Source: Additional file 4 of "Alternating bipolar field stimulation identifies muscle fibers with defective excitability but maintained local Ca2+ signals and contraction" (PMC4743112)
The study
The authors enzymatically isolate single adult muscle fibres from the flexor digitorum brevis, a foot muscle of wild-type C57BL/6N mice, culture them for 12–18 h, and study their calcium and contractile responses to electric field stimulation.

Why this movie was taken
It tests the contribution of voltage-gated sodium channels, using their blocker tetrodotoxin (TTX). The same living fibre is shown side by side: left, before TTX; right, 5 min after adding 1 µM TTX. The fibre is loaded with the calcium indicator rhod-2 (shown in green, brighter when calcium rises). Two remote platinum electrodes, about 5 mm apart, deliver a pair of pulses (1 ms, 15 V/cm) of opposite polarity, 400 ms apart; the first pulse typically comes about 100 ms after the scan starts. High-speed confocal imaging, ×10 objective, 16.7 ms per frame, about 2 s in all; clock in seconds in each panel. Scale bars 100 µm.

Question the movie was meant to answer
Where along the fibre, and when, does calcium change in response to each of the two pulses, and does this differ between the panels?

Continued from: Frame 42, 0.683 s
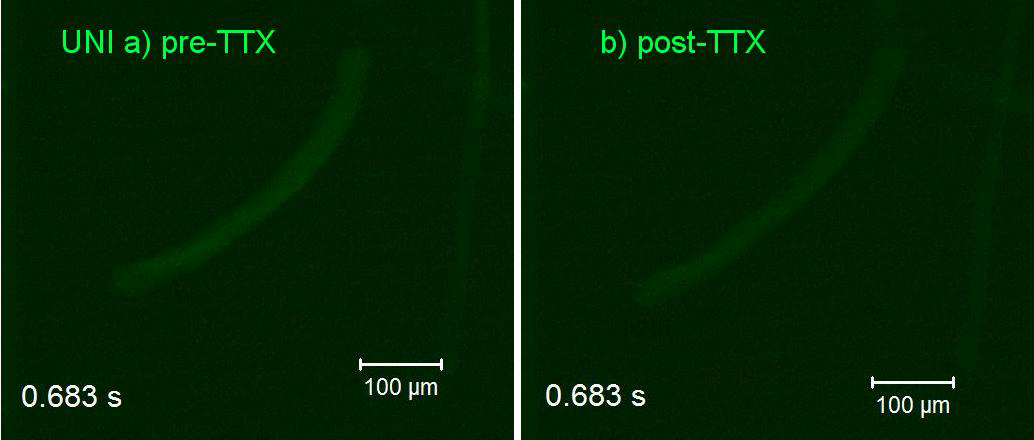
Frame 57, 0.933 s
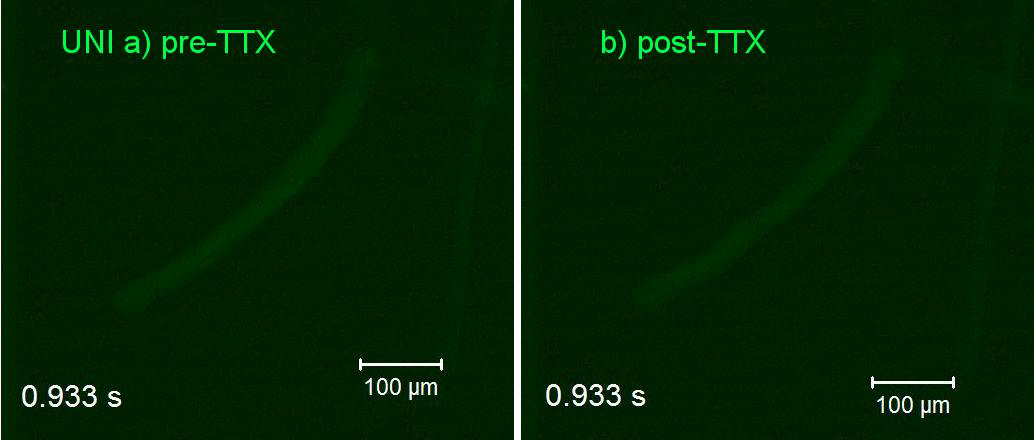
Before TTX, the fibre completes its relaxation and returns to its resting length and shape after the second twitch. Its tips separate by a further 6–7%, mostly before about 0.77 s, then creep only slightly. The lower end swings back down and the deepened curve opens, but the cell also lengthens about 4% along its own length, so sarcomere re-extension contributes more than unbending. Elastic recoil probably dominates once most cross-bridges have detached, with viscous drag or attachments slowing the final drift. Rhod-2 fades from end to end to within about 3% of its peak rise, still roughly a quarter above its very first level. This fits SERCA refilling the store while calcium is unloaded slowly from parvalbumin, or while some dye reports mitochondrial calcium; the signal cannot tell these apart.

After TTX, no late release appears in either half, and the slight bend from the local contraction settles out. The lower end keeps only a faint calcium excess, about 2% of its peak rise, and the end that answered first keeps a similar trace, while the middle is at baseline. Each release therefore stayed tied to its own pulse and region.

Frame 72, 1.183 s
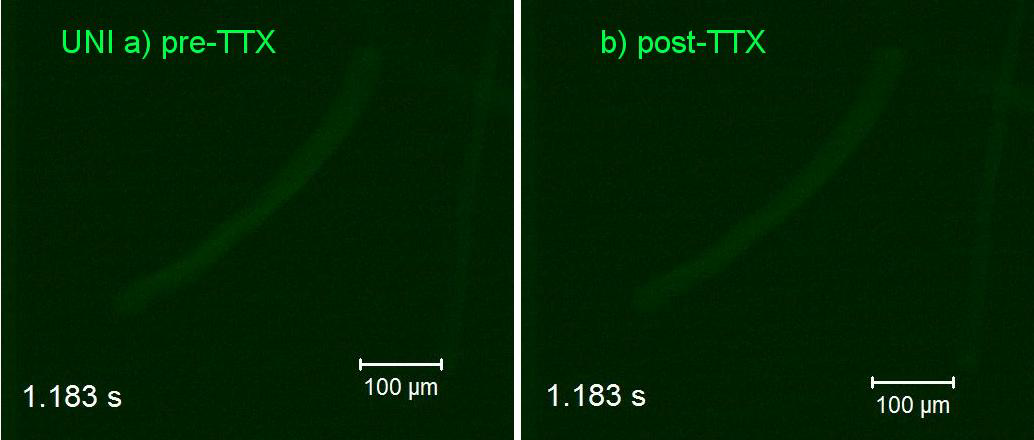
The fibre stays mechanically at rest in both conditions, with its calcium store effectively closed. Before TTX, length and curve hold within measurement noise, so its recoil is complete. Rhod-2 looks unchanged from frame to frame, but averaged over several frames it fades by a few per cent along the whole length, the end of the slow calcium tail left by the second release. After TTX, neither the end that answered the first pulse nor the end that answered the second brightens again, and the curve holds still.

This quiet follows the second response by more than half a second, with no further pulse expected. The fibre thus shows no repetitive firing or spontaneous release visible at this resolution, supporting the view that each earlier release was driven by its own pulse. The return to a low, even signal also argues against lasting calcium overload or contracture from the field stimulation or the toxin.

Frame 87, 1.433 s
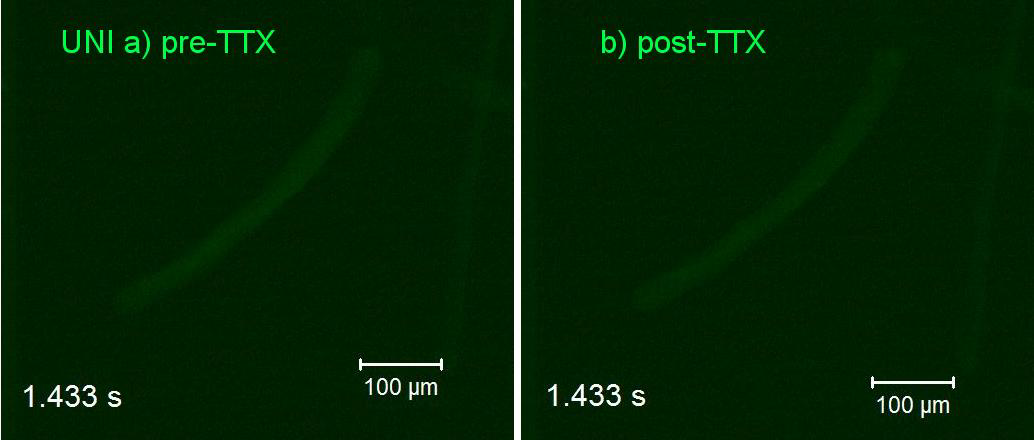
The fibre did not visibly change in either condition between 1.183 and 1.433 s. Rhod-2 stays dim from end to end, with unevenness no larger than the flicker between neighbouring frames, and the tips and curve hold still before and after TTX.

This extends the quiet to more than 800 ms after the second response. Resting calcium is probably held low by a closed RyR1 store and continuing SERCA uptake. When frames are averaged, the untreated signal is still about 16% above its first level and falling very slowly, as could come from parvalbumin unloading or from dye in mitochondria. After TTX, a trace of about 10% above the starting level persists at the two ends that answered the pulses, but not in the middle. It amounts to only 1–2% of either release and causes no movement, so a lasting leak or damage is not indicated, though such a small trace cannot rule out subtle changes. The quiet also adds to the evidence that the calcium rises were driven by the pulses rather than by spontaneous activity.

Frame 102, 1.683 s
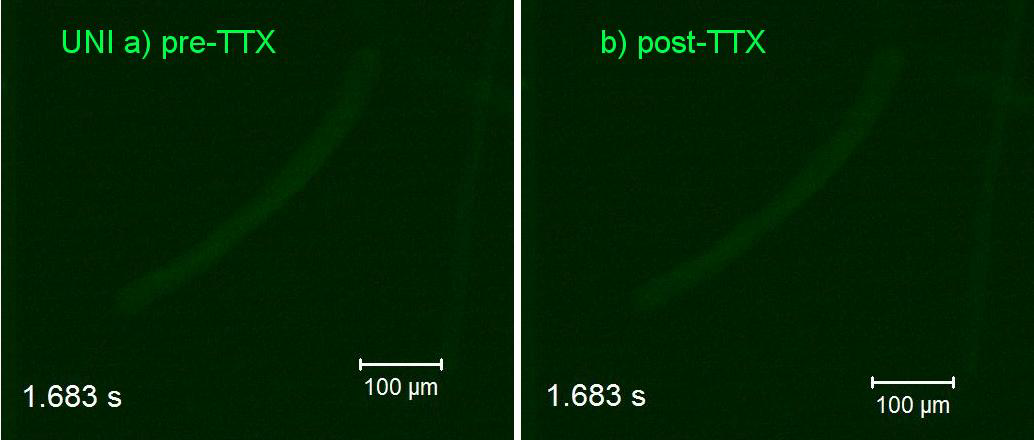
The fibre stays at rest before and after TTX, with no visible movement between 1.433 and 1.683 s. Rhod-2 remains dim from end to end, varying between single frames only by flicker; averaged, the untreated signal loses a further 2–3% as its slow tail fades. The balance between small store leak and SERCA uptake is probably nearly steady, with too little calcium on troponin C to drive contraction.

Quiet has now lasted more than a second after the second response, and no slow after-release, which a briefer record could have missed, is evident. The fibre's only visible calcium rises therefore remain the two that appeared 400 ms apart: end to end before TTX, and confined to opposite ends after it. This rest adds no new test of the mechanism. Direct activation of Cav1.1 by the field at the cathode-facing end remains the likeliest account of the local releases, but membrane voltage was not measured.

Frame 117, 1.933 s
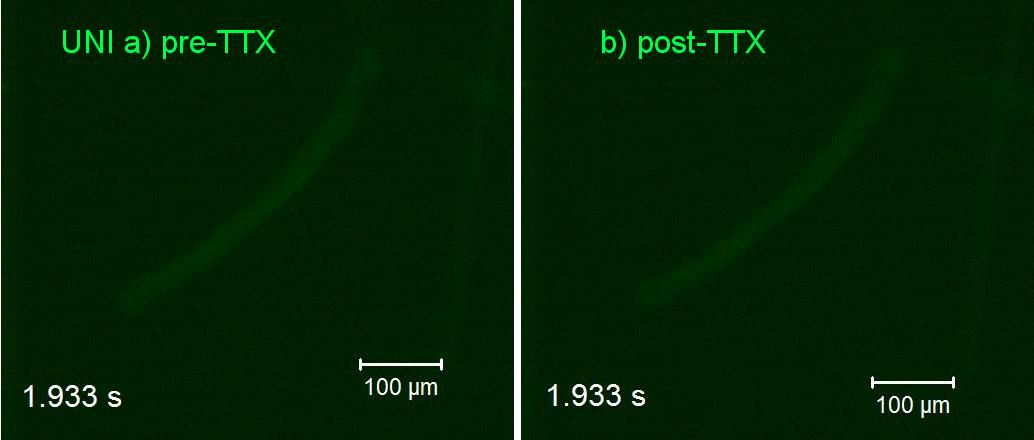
The fibre remains at rest in both conditions and did not visibly change between 1.683 and 1.933 s. Rhod-2 stays dim from end to end, any unevenness comes and goes between neighbouring frames, and the tips and curve hold still, so resting calcium is probably still set by a closed store and steady SERCA uptake.

The record thus nears its end with the fibre quiet for over 1.3 s after the second response, and its answer stands. With sodium channels working, either polarity released calcium along the whole cell within one frame and produced a twitch. With TTX, each pulse released calcium only at one end, the end switched with polarity, and little shortening followed. Spread along the fibre therefore needed TTX-sensitive channels, whereas local release did not. Without a washout or a time-matched control, a change over the 5 min unrelated to TTX is not formally excluded, though both ends remained responsive.

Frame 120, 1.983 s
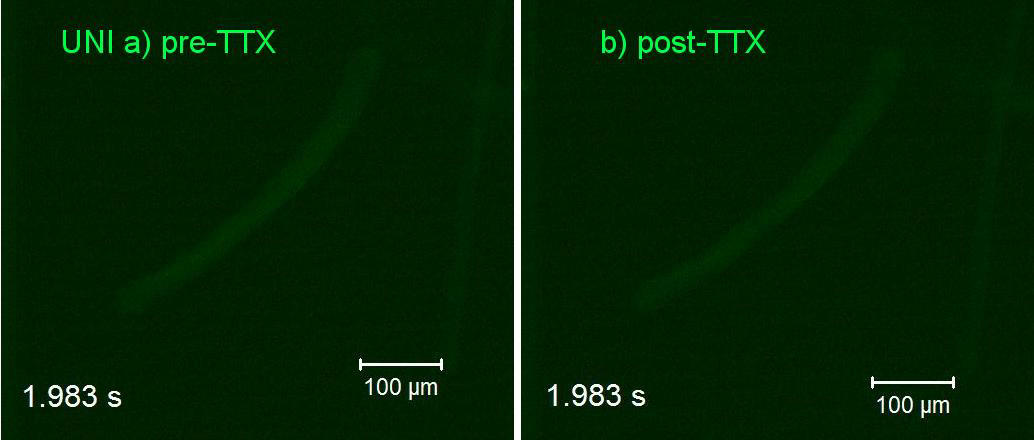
The fibre did not visibly change in either condition between 1.933 and 1.983 s: rhod-2 stays dim from end to end, with variation no larger than the flicker between neighbouring frames, and the tips and curve hold still. The record therefore closes with the cell at its starting length and shape, its calcium probably still held low by a closed RyR1 store and steady SERCA uptake.

These last 50 ms add no new test of the mechanism. Mechanically each response was fully reversible. Calcium recovery was nearly but not quite complete: averaged over the closing frames, rhod-2 is still about 12% above its first level along the untreated fibre. After TTX it is 10–15% above at the two ends that released calcium, with no excess in the middle. That trace, 1–2% of the peak rise, follows where release occurred, and may be slow unloading of parvalbumin or dye in mitochondria. Whether the local releases came from direct field activation of Cav1.1 on the cathode-facing membrane remains an inference, since neither membrane voltage nor the electrodes' positions can be seen here.

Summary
In a muscle fibre, the action potential distributes the calcium trigger along the cell. Sodium channels carry it, Cav1.1 and RyR1 convert it into calcium release, and SERCA and buffers then clear the calcium. This fibre rested until 0.183 s. At 0.200 s, before TTX, rhod-2 rose from end to end within one 16.7 ms frame. A twitch followed, shortening the cell by about 13% along its length at 0.233 s while calcium was already falling; three-quarters of that length was regained by 0.300 s. The reversed pulse at 0.600 s evoked a second full-length release of nearly equal size and a twitch that peaked at 0.633 s, with length recovered by 0.933 s.

After TTX, the first pulse raised calcium only in the upper 40–45% of the fibre and the second only in roughly the lower third. At the responding ends the rise was about nine-tenths as large as before TTX. Each faded in place within about 100 ms, slightly bending the cell with little shortening. Direct activation of Cav1.1 by the field at the cathode-facing end probably explains these releases. Both conditions stayed quiet to 1.983 s, with a trace of 1–2% of the rise remaining where calcium had been released.

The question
Before TTX, calcium rose along the whole fibre at both pulses (0.200 and 0.600 s), whatever the polarity. After TTX, it rose at the same times but only at one end, and the end switched when polarity reversed. The 0.217–0.267 s and 0.616–0.683 s frames show no later spread.

The movie answers where and when clearly, to within one frame. It answers why only partly: conduction is too fast to resolve, membrane voltage and electrode positions are unseen, and this is one principal fibre without washout or a time-matched control. A companion movie of the study helps: removing external sodium likewise confined release in another fibre to alternate ends, and restoring sodium brought back full-length release. Sodium-channel dependence of the spread is strongly supported; cathodal activation remains an inference.

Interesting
First, the untreated fibre bowed in opposite directions in its two twitches (0.250 and 0.650 s). After TTX, release ran along the outer edge at the first pulse and the inner edge at the second, and the cell bent slightly in the same two senses. Before TTX, rhod-2 was also weighted slightly toward those edges. Polarity may therefore activate one edge earlier or more strongly. Confidence is moderate, since bending through focus and drag also contribute. Swapping pulse order, with faster line scans across the width, would test it.

Second, a near-vertical neighbour already showed local release that switched ends before TTX, so this pattern needs no toxin; another untreated fibre in a companion movie does the same. Its order of ends reversed after TTX, so the field's angle or the fibre's state may have changed between recordings. Confidence is high for the pattern and low for the cause. Rotating the field, grading its strength and imaging a voltage dye would test it.

Third, the local signals fell sooner than the full-length ones (about 15% against 25% of the rise left after 50 ms), although they began nearly as large at the same ends. Diffusion into silent cytoplasm, with its free buffers and pumps, could explain this. The later trace stayed where release had occurred, perhaps from parvalbumin unloading or mitochondrial dye. Confidence is moderate for the difference and low for either cause. Blocking contraction and using a low-affinity, strictly cytosolic indicator would help.

